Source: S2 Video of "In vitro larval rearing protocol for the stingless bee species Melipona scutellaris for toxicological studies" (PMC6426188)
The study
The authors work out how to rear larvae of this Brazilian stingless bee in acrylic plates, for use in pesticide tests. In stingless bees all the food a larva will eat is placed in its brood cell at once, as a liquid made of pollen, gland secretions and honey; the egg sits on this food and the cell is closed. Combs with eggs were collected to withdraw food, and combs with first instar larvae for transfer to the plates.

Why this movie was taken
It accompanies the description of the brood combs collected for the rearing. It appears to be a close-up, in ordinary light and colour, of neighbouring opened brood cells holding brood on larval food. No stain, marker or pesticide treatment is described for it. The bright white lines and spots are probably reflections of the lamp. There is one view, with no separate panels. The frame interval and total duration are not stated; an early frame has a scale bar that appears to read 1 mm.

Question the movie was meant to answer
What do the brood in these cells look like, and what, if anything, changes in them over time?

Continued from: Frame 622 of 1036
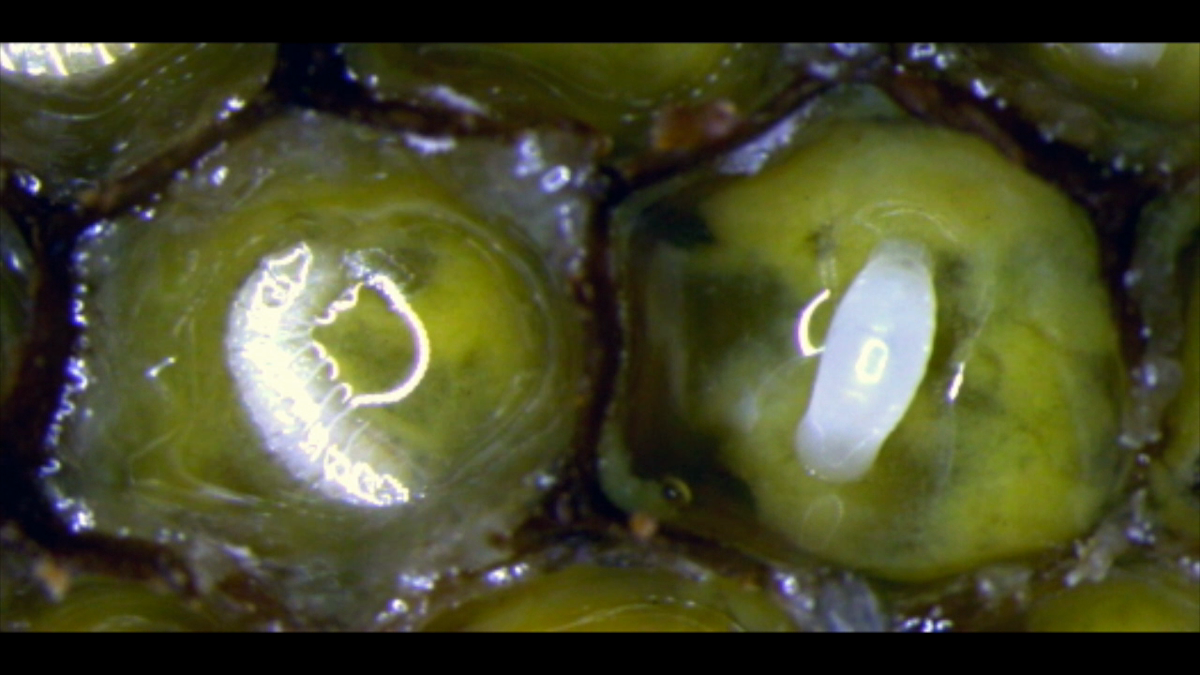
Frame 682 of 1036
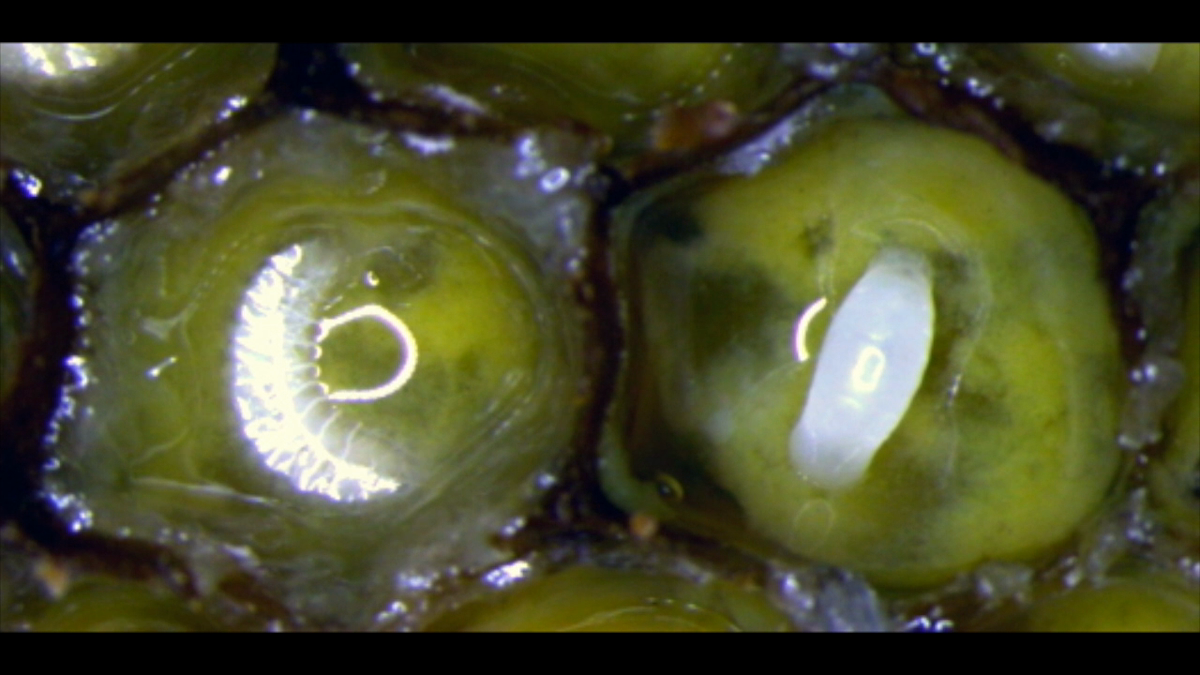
The larva finishes its re-curl early and then shows the same even C in image after image. The upper end bends inward and the speckled outer flank becomes regularly cross-folded, so the body has probably rolled slightly as inner-side muscles shortened. The meniscus settles into a loop pinned on successive inner folds. The rough patch beyond it shrinks to one small spot that stays put. In one image, about two-thirds through, the loop peaks toward that spot, then rounds off while the C barely changes. A submerged tip, perhaps a working head, could pull on the surface this way, but so could a bubble, and no swallowing is visible.

The edge larva shifts a little again. The egg-like neighbour continues to slide, by about 0.1 mm in all, and turns by a few degrees while its flanking glints shrink. The food around it mostly flows the same way, and on the leading side as far as the egg or farther, spreading outward toward the cell wall. With no bending or segmentation, the egg therefore seems to be carried passively as its food shifts, perhaps by settling or drying, not to be hatching.

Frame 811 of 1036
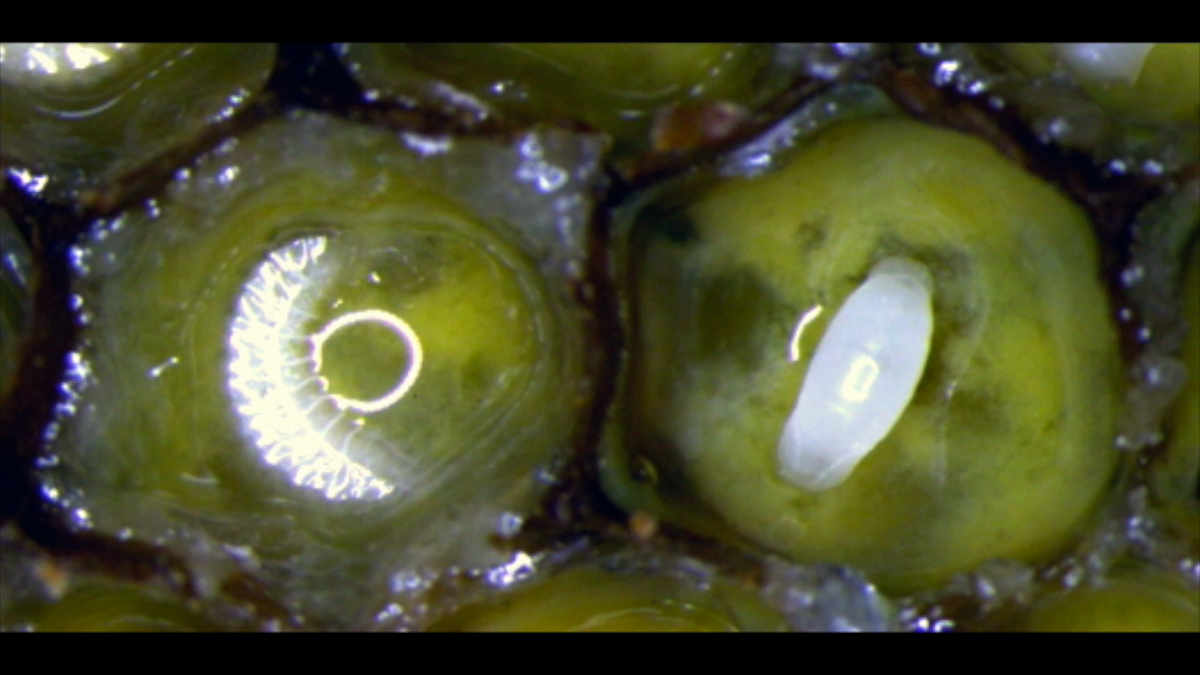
The egg-like body keeps up its slow, passive-looking slide, now with a further turn of about 4 degrees. Its lower end moves about 0.14 mm and its upper end half as far, a little at a time, with no bend or burst like the larva's. Food on all sides still drifts the same general way, farthest next to the lower end, so a food current is probably both carrying and turning it. Clear caps remain at both ends of the opaque interior, with no change in clarity. Fluid between a late embryo and its chorion would look like this. No tear or emerging segment shows hatching.

The larva makes only small adjustments within its C. The meniscus first draws to a point against the inner folds, then spreads over more of them and rounds up as the upper end curls inward, probably by mild shortening of inner-side muscles. Small glints also come and go near the lower inner folds, so such spots alone cannot identify the head. The edge larva's folds repeatedly sharpen and blur, showing continued movement.

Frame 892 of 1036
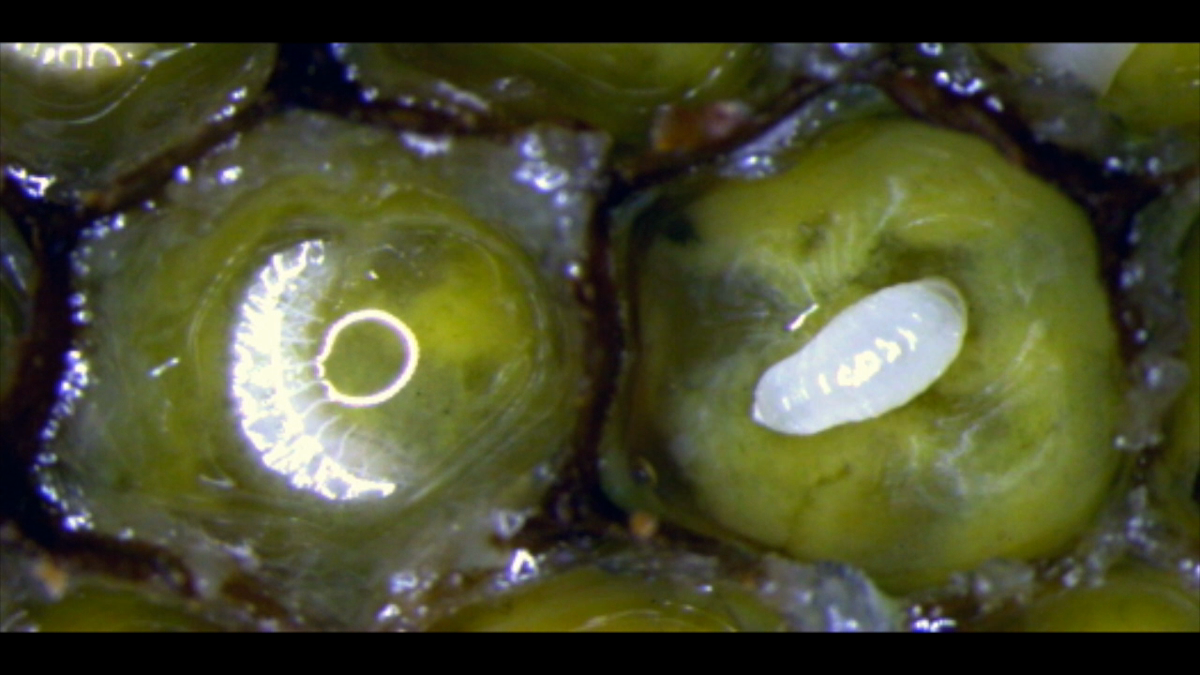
The egg-like body is now active: a larva is probably moving inside its thinning chorion and beginning to hatch. It starts to turn over the first images and swings round by about 34 degrees in all, shortening slightly as it goes. The clear cap at its lower end fills with opaque body, while the one at the upper end remains, as expected if the embryo presses into one end of a shell that still encloses it. Its single smooth glint breaks into a row of bands, and a shallow waist and bend appear, changing from image to image, so segmented cuticle now shows through and body-wall muscles are probably flexing it. Fine streaks spread through the surrounding food, so the body is probably pulling on its surface film or releasing egg fluid. No torn shell is visible. Passive drift alone no longer explains this body.

In solitary bees the embryo swallows fluid and swells before the chorion splits (PMC5570067); swelling could fill the cap in the same way, but is not shown here.

The older larva meanwhile opens its C for the fourth clear time, staying open through about three images, and has re-curled by mid-interval. The meniscus follows the bend and then rounds up, again without visible swallowing.

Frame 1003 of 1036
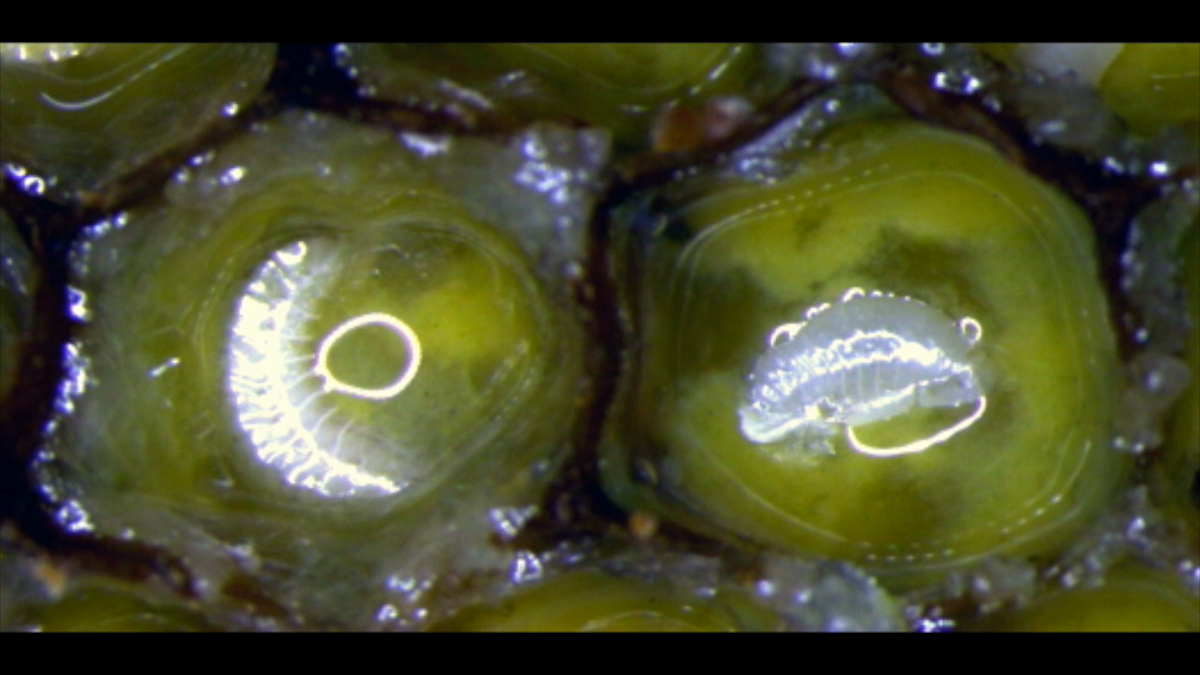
The egg-like body is now clearly a young larva coming out of its egg. It first rocks, turns a further 15 to 20 degrees with small reversals, and lengthens and shortens by up to a tenth, as expected if body-wall muscles are working inside a loosening covering. The clear cap at its upper end persists throughout. Then, between two consecutive images, the opaque outline gives way to a translucent, arched body with full segmental folds, so the covering has opened over most of the body. The opening itself was not recorded and its speed is unknown.

Flaky, pleated material now clings beside the lower end and a thin pale strip lies along the underside, probably collapsed chorion or embryonic membrane. In honeybees the chorion disintegrates from the emerging larva, whereas in many solitary bees it splits and stays loosely around the first instar (PMC5570067); a clinging sheet resembles the second more. The larva is about as long as before, so shedding and unfolding explain the change better than growth. The food's streaked film becomes smooth, and a new meniscus and beads pin to the body, perhaps because egg fluid wets the surface or the larva sinks into it. The larva then flattens its arch slightly; no feeding is visible.

The older larva mostly rests, while the edge larva withdraws from view.

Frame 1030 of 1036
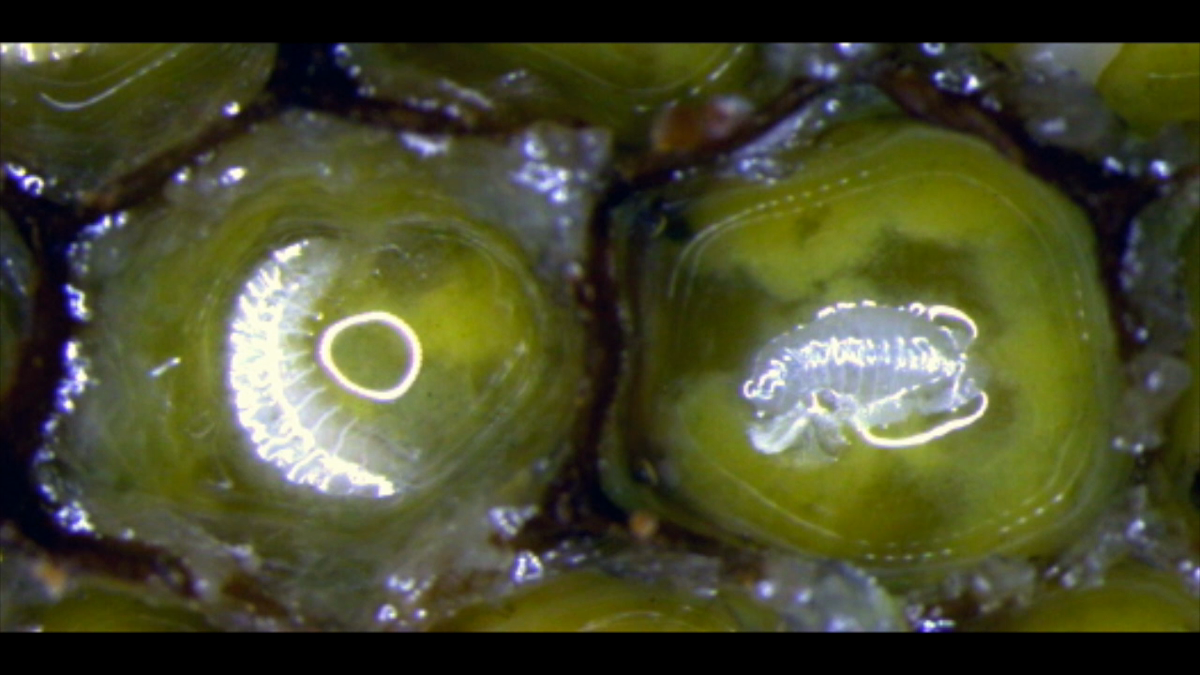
The newly emerged larva is probably working itself out of the last of its egg covering. In one image it is bent sharply into a shortened, humped arch, presumably by contraction of its inner-side muscles; in the next it is longer and straighter. The bend seems to do visible work: the end that had merged with a smooth pale cap now stands free, with its own segment folds and meniscus. The cap is left beside it, joined to the crumpled, pleated sheet. This looks like collapsed chorion, perhaps with embryonic membrane, and a thin pale strip along the underside may be more of it. The larva still seems attached to these remnants, so the covering is not fully shed.

Food clings to the new cuticle, its meniscus breaking into small loops during the bend and rejoining afterwards. Each pose is a single still image, so how fast the larva bent and straightened, or how often, is unknown.

The older larva keeps its C, with only a small adjustment that frees the meniscus from its inner folds. No feeding is visible in either larva.

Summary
Each brood cell is a self-contained nursery. A legless larva rests at the surface of its food store, bending by body-wall muscles acting against pressurised haemolymph. The movie is a series of about 104 still images, each repeated for ten frames, with an unknown time between them, so poses and their order are known but speeds are not. The older larva mostly lies in a C and opens into a shallow arc four times: around frames 71–90, 331–370, 601–620 and 821–850. It is curled again in the images that follow, by about 101, 371, 621 and 861. The food meniscus clings to its segments and changes with its bending.

The egg-like neighbour, with clear caps at both ends from the start, moves very little until about 621. It then slides roughly 0.2 mm and turns a few degrees by 811, while the food around it mostly flows the same way. From about 831 it turns further, shows bands and bends within its covering. Between the images at 971 and 981 the covering opens, exposing an arched, segmented larva with pleated material clinging to it. A sharp bend at 1011 then frees one end from this sheet. This is most likely hatching, with the covering not fully shed.

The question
The movie answers it partly. It shows clearly what the brood looks like: a curled, segmented larva beside a smooth egg on food (frame 1). It also shows clearly that both change. The larva bends and re-curls (343, 502), whereas the egg-like body is shifted (811), becomes active (892) and becomes a segmented larva beside a probable shed covering (1003, 1030). That sequence strongly supports hatching, although the shell's first opening fell between two images. The movie does not show swallowing, measurable growth or real timing. With one view and a single probable hatching, it cannot say how typical these behaviours are or what triggers them.

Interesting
1. The egg slides before any segments show (621–811), starting in one distinct step. The surrounding food moves with it and in places farther, so I now favour passive transport by shifting food, with moderate confidence; the step appears in the same image as the older larva's re-curl, which could be coincidence or a common disturbance. Time-stamped imaging of live and killed eggs on the same food would test it.

2. The covering seems to come off as a collapsed sheet, and bending helps free the larva (981–1030). In honeybees the chorion disintegrates, while in many solitary bees it splits and stays loosely around the first instar; the same survey calls for stingless bees to be studied (PMC5570067). I am moderately confident of the shedding, less so of the mechanism. Electron microscopy of the remnants and temporary immobilisation near hatching would test it.

3. The older larva's openings begin 26, 27 and 22 images apart, so they could be roughly periodic if the images were evenly spaced; three gaps are too few to be sure, and movements between images could be missed. They could sample fresh food, mix it or keep the spiracles clear; disturbance by light or opening the cell is also possible. I am confident of the repetition but not its purpose. Continuous video, dyed food, side-view imaging and dim infrared light at controlled humidity would help.

